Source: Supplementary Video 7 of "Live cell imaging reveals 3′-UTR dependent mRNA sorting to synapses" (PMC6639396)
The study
The authors film reporter mRNAs in living cultured rat hippocampal neurons to test how the 3'-UTR (the untranslated end) of the Rgs4 mRNA, neuronal activity and the RNA-binding protein Staufen2 influence mRNA transport in dendrites.

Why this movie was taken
It is part of the basic description of how single RNA granules behave in dendrites, here in a region with a dendritic branching point. The neuron, 12 days in culture, was cotransfected with the MS2+Rgs4 3'-UTR reporter (LacZ coding sequence, MS2 stem-loops, Rgs4 3'-UTR) and a GFP-tagged MS2 coat protein that binds the stem-loops, so discrete GFP spots report reporter mRNA granules; unbound protein adds diffuse background. Single panel, one channel, shown in inverted grey (signal dark). The supplement says an arrowhead marks the granule of interest. Spinning disk microscope, about 15.3 frames per second; the printed clock runs from 0 to 29.988 s, and playback is 2x real time. Scale bar 10 µm.

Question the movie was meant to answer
Do reporter mRNA granules move in dendrites near a branching point, and if so, along what paths?

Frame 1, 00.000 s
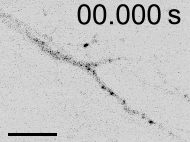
A hippocampal neuron keeps selected mRNAs out of the soma-only pool by packing them with RNA-binding proteins into granules, which motors carry along dendritic microtubules so that proteins can be made near synapses. In other work, dendritic microtubules have been shown to run in both polarities, so kinesins and dynein can both engage a granule and it may go outward, pause or reverse. A fork adds a choice: each granule must enter one daughter branch, stay in the parent, or cross from one daughter to the other. The reporter here carries the Rgs4 3'-UTR, and MS2 coat protein-GFP marks it, so the movie tests which of these paths granules take.

At the start, the thicker dendrite, probably the side toward the soma, splits into a faint thin branch and a longer daughter. Several compact GFP spots sit along the longer daughter, two close together partway down and a strong one farther out, while smaller ones lie at the fork and one or two weak ones in the thin branch. Reporter RNA has therefore already reached beyond the fork. The grainy signal filling the parent shaft probably includes unbound coat protein. One frame cannot tell docked granules from travelling ones, and spot intensity alone does not give RNA copy number.

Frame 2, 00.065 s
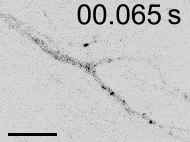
The granules hold their positions over this single 65 ms step, as expected for large RNA-protein particles. In other work, β-actin and Arc mRNA particles run along dendrites at roughly 1 µm/s on average (PMC10946522), so even a travelling granule at that speed would advance less than a tenth of a micrometre here. The close pair in the longer daughter and the strong granule farther out have not visibly moved, but that does not show they are docked.

Unbound coat protein is much smaller and could diffuse several tenths of a micrometre or more in the same time. Its movement, together with photon noise, probably explains why the grain in the parent shaft and at the fork is partly rearranged, so some of the small fork spots are doubtful as granules. Both weak spots in the thin branch recur at the same places above the shaft between them, which favours stationary structures there over noise. Faint signal now suggests that the thin branch curves onward, giving granules a longer possible route than first apparent.

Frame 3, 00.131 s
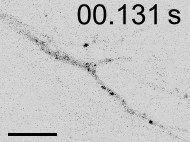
The granules still show no resolvable transport. Over the 0.13 s since the start, a motor running at about 1 µm/s would carry one only about 0.13 µm, less than the width of a diffraction-limited spot. The close pair and the strong outer granule in the longer daughter keep their places, so they could still be docked, pausing or moving slowly.

The inner spot in the thin branch has now persisted too, which favours a real granule or small cluster over noise. Much of the grain in the parent shaft and at the fork has rearranged again, as expected from photon noise and diffusing coat protein, but the strongest spot inside the fork has kept its place since the start and may be a granule resting at the branching point. None can be said to have chosen a branch.

A strong spot beside the fork, outside the visible dendrite, also stays put; it may sit in a very thin neighbouring process or be non-granule material.

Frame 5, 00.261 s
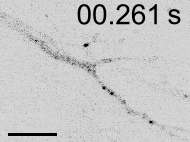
The granules in the longer daughter still make no resolvable run. A motor hauling steadily at about 1 µm/s would by now have carried one roughly a quarter of a micrometre from its starting point. The strong outer granule has shifted by clearly less than that, so it is more likely docked, paused or slow, although a longer pause before a run remains possible. The close pair sharpens into two compact spots in the same places, consistent with two separate granules.

In the thin branch, the inner signal looks more drawn out in this frame, but its peak stays at the same place, so a stationary weak granule or small cluster still fits; coat protein pooled in a slight swelling is the main alternative. Faint signal traces this branch farther outward, probably because diffusing coat protein samples an existing process, since a dendrite could not grow that far in 0.13 s. A small spot in the parent shaft, well before the fork, keeps its place and is a better granule candidate than the shifting grain around it.

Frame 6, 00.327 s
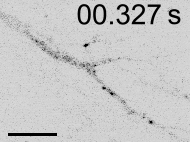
The granules in the longer daughter still make no resolvable run: the close pair and the strong outer granule hold their places, although 0.33 s of steady hauling at about 1 µm/s would have carried each roughly a third of a micrometre. Docking, pausing or slow movement therefore remains likelier than a run at that speed.

In the thin branch, the inner signal looks grainier in this frame, but its peak has recurred at one site throughout the first 0.33 s. Freely diffusing coat protein would not keep a peak in place, so a stationary weak granule, or a small swelling that holds more coat protein, fits better. Two small compact spots now stand out at the fork, one at the mouth of each daughter. The one at the thin branch's mouth has been there since the start, which favours a granule resting at the branching point; the other could still be chance grain.

The parent-shaft spot also keeps its place, which strengthens it as a granule. Beside the fork, faint signal again trails outward from the strong spot, supporting a thin neighbouring process.

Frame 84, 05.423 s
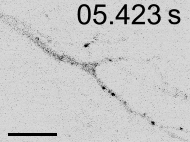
A motor is now hauling a reporter granule back along the distal continuation of the longer daughter, toward the fork and probably the soma. This compact spot enters from beyond the field and steps inward in one direction, covering roughly 1.5 µm in 0.33 s. Diffusion would rarely keep a granule this directed. Its speed, about 4 to 5 µm/s, suggests motor transport, perhaps by dynein, though mixed microtubule polarity means kinesin could also drive it. The 1 µm/s benchmark is therefore too low for this granule.

A fainter granule has already used the branching point. From about 2.5 s it runs inward along the thin branch, passes the fork near 3.9 s and is now about 6 µm into the parent dendrite, averaging about 4 µm/s. It is so weak that it shows mainly as a continuous track over many frames.

The other granules differ. The strong outer one has crept outward by about 0.5 µm in 5 s and the farther member of the close pair by about 0.25 µm, while the nearer member held its place, consistent with tethering or slow local movement. The thin branch's inner signal stays at one site, a weak, largely stationary granule. Its onward curve also recurs, supporting a real process.

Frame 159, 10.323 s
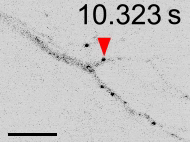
A reporter granule in the thin branch is now moving back toward the fork. During the last 0.33 s it shifts step by step about 0.5 to 0.7 µm along the shaft, at roughly 2 µm/s, while nearby granules barely move. Such consistent direction suggests a motor, dynein or kinesin on mixed-polarity microtubules, although this short run alone cannot exclude diffusion. The arrowhead confirms that this is the granule of interest.

It becomes compact only at about 10 s, just inward of the weak stationary signal, which had itself dimmed by about a third at 6.7 s. The two may be the same granule set free, or a separate, brighter granule that rose into focus; its sharp gain in signal fits a focus change better than slow loading. Meanwhile a fainter granule ran inward along the thin branch from its far bend, covering about 9 µm between 5.4 and 8.8 s at 2.8 µm/s, so the onward curve is a real route for granules.

In the longer daughter, the nearer member of the close pair has moved inward about 0.4 µm; the strong outer granule has hardly shifted, supporting tethering. The fast inward granule was lost beside that outer granule at about 6.7 s, so it may have stopped there or left the focal plane. The marked granule has not yet reached the fork.

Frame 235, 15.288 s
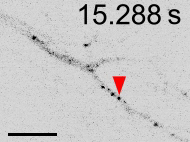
The marked reporter granule has crossed from one daughter dendrite to the other and is now heading outward. It ran down the thin branch, rounded the inner edge of the fork at about 11.5 s and entered the longer daughter without stopping, at roughly 2 to 3.5 µm/s and without passing into the parent shaft. Motion toward the fork thus became motion away from it within one unbroken run. A motor could do this without switching if microtubules of suitable polarity link the daughters, and the lack of a pause favours that over a kinesin-dynein switch, without excluding it. The whole route is about 11 µm, averaging 2.2 µm/s.

The granule passed each member of the close pair, slowed to about 1 µm/s at the farther one, and is now just beyond it, advancing about 0.6 µm in 0.33 s. The pair stayed put, so a travelling granule can share a narrow shaft with apparently docked ones. The strong outer granule has crept about 0.5 µm outward, so strict tethering is too firm. In the parent dendrite, another granule entered the field at about 13.2 s and runs toward the fork at 3 to 4 µm/s, while a fainter one ran the opposite way there at about 3.5 µm/s, so both directions are in use in one shaft.

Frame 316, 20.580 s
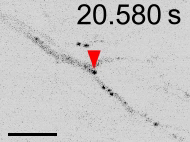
The marked reporter granule has reversed in the longer daughter and returned to the fork. It went about 1.3 µm farther out, turned at about 15.9 s beside a weak resident spot, came back slowly past the close pair at about 1.3 µm/s, then sped up to about 2.3 µm/s. It now lies about 7 µm inward of its position 5 s ago, at the daughter's mouth, advancing about 0.8 to 0.9 µm in the last 0.33 s. Reversal along one shaft, with hardly a pause, could come from a kinesin-dynein switch or from a change to a microtubule of opposite polarity. Whether it will enter the parent or thin branch is still open.

A second granule has made a different choice. The bright one running along the parent slowed, left the shaft sideways before the fork at about 17 s, dimmed and nearly paused for about 2 s where a thin neurite runs beside the parent, then ran along the neighbouring process at about 2.6 µm/s toward the stationary spot. The neighbouring process is therefore a route that granules use, probably a thin side branch of the parent.

The close pair holds its sites, so this is not movement of the whole dendrite. The strong outer granule swung about 0.9 µm outward and came back, so it is only loosely held.

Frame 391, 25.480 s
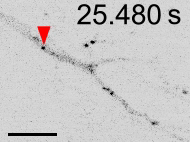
The marked reporter granule has chosen the parent dendrite, so it has now been followed in all three arms of the branching point. It crossed the fork between about 20.8 and 22 s, slowing slightly to about 1.8 µm/s but not stopping, then ran inward at about 2.5 µm/s. It now lies about 10 to 11 µm past the fork, an average of about 2.4 µm/s since the last view, and it is still stepping inward, about 0.7 to 0.9 µm in the last 0.33 s. Such sustained, one-way travel is hard to explain by diffusion and favours a motor, perhaps dynein if this leads to the soma, though mixed microtubule polarity leaves kinesin possible. At its earlier passage it went from daughter to daughter; this time it takes the parent, so the fork does not impose one path on a granule.

The close granules in the longer daughter barely move, while the strong outer one has shifted about 0.4 µm back inward, suggesting local jostling around a loose tether rather than slow outward transport. In the neighbouring process, the runner merged with the stationary granule at about 21 s and a spot then went on to rest about 1.4 µm beyond it by 22 s. The runner has probably passed it, although the two could have exchanged places while merged.

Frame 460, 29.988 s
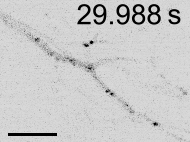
The marked reporter granule has gone on inward along the parent dendrite and out of view. At about 26.5 to 27 s it passes the resident spot there, leaving that spot in place, and then loses its compact signal; a fading patch carries on inward until about 28.5 s. Since the shaft is also blurred toward that side, it has probably sunk out of focus, though break-up cannot be excluded. Another, fainter granule is now running the opposite way in the parent, toward the fork at about 4 µm/s.

In the longer daughter, the nearer member of the close pair moved outward about 0.7 µm, mostly between 26 and 27 s, up to a weaker spot that had sat between the two, and is now holding still; such a short shift fits a loose tether or a brief motor pull. The strong outer granule stays within its usual range. In the neighbouring process, the runner's probable resting spot remains beside the resident one, suggesting that runs can end in docking.

Over 30 s, then, most bright granules stayed local, while several ran fast and in both directions. One visited all three arms of the fork.

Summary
The neuron packs reporter mRNA into granules that can stay at local dendritic sites or be hauled along the shaft, probably by kinesin or dynein on microtubules. Granules had already passed the fork at 0 s, and none moved resolvably in the first 0.33 s. From about 2.5 to 6.9 s a faint granule ran from the thin branch through the fork into the parent at about 4 µm/s, and at about 5.4 s a brighter one ran inward along the distal longer daughter at 4–5 µm/s. The marked granule ran down the thin branch (10.3 s), rounded the fork (11.5 s), went out along the longer daughter, turned (15.9 s), returned to the fork (20.6–22 s) and ran inward along the parent (25.5 s), mostly at 2–3 µm/s, slower around the turn. It passed a resident spot at about 27 s and faded, probably out of focus. A second bright granule came outward along the parent from 13.2 s, left it before the fork at about 17 s and ran into a thin neighbouring process, where it probably came to rest at about 22 s. Most other bright granules stayed local; the strong outer one swung by up to about 2 µm and ended about 1 µm farther out.

A weaker third spot sat within the close pair from the start, and the nearer member moved out to it after 25.5 s. The motors, microtubules and any docking partners are inferred, not seen.

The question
Yes, reporter granules move near the branching point, in both directions and along several paths. The marked granule can be followed through the whole film: thin branch to longer daughter, back to the fork, then into the parent. Both passages through the fork and the turn are visible, and the granule stopped at neither passage. Another granule went from the thin branch straight into the parent, and one in the parent left by a side process before the fork, so the fork does not commit granules to a single path. The faint runners are near the noise and are seen best as tracks over many frames. One neuron without a control reporter cannot show what the Rgs4 3'-UTR contributes.

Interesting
First, the marked granule revisited the fork and took a different arm the second time, which could mean that granules sample branches before settling. I am sure of the route and unsure of the purpose. Tracking many granules across forks, with microtubule polarity mapped by plus-end comets, would test whether the choices are random or follow tracks.

Second, runs of 2–5 µm/s are fast compared with the 1.0–1.3 µm/s average reported for β-actin and Arc mRNA in dendrites (PMC10946522). Granules might ride on vesicles, as RNA granules do on lysosomes in axons (PMC6890474), or be pulled by several motors. I am fairly sure of the speeds, unsure of the cause. Two-colour imaging with endosome or lysosome markers, plus acute motor inhibition, would help.

Third, travelling granules slowed, turned or stopped beside resident ones: the marked granule slowed at the close pair and turned at a weak resident spot, and the runner in the neighbouring process rested 1.2–1.5 µm beyond a resident. Granules may stop at preferred places, but this could be chance, since the marked one also ran past residents. Longer filming with synaptic markers would test whether stops coincide with synapses.

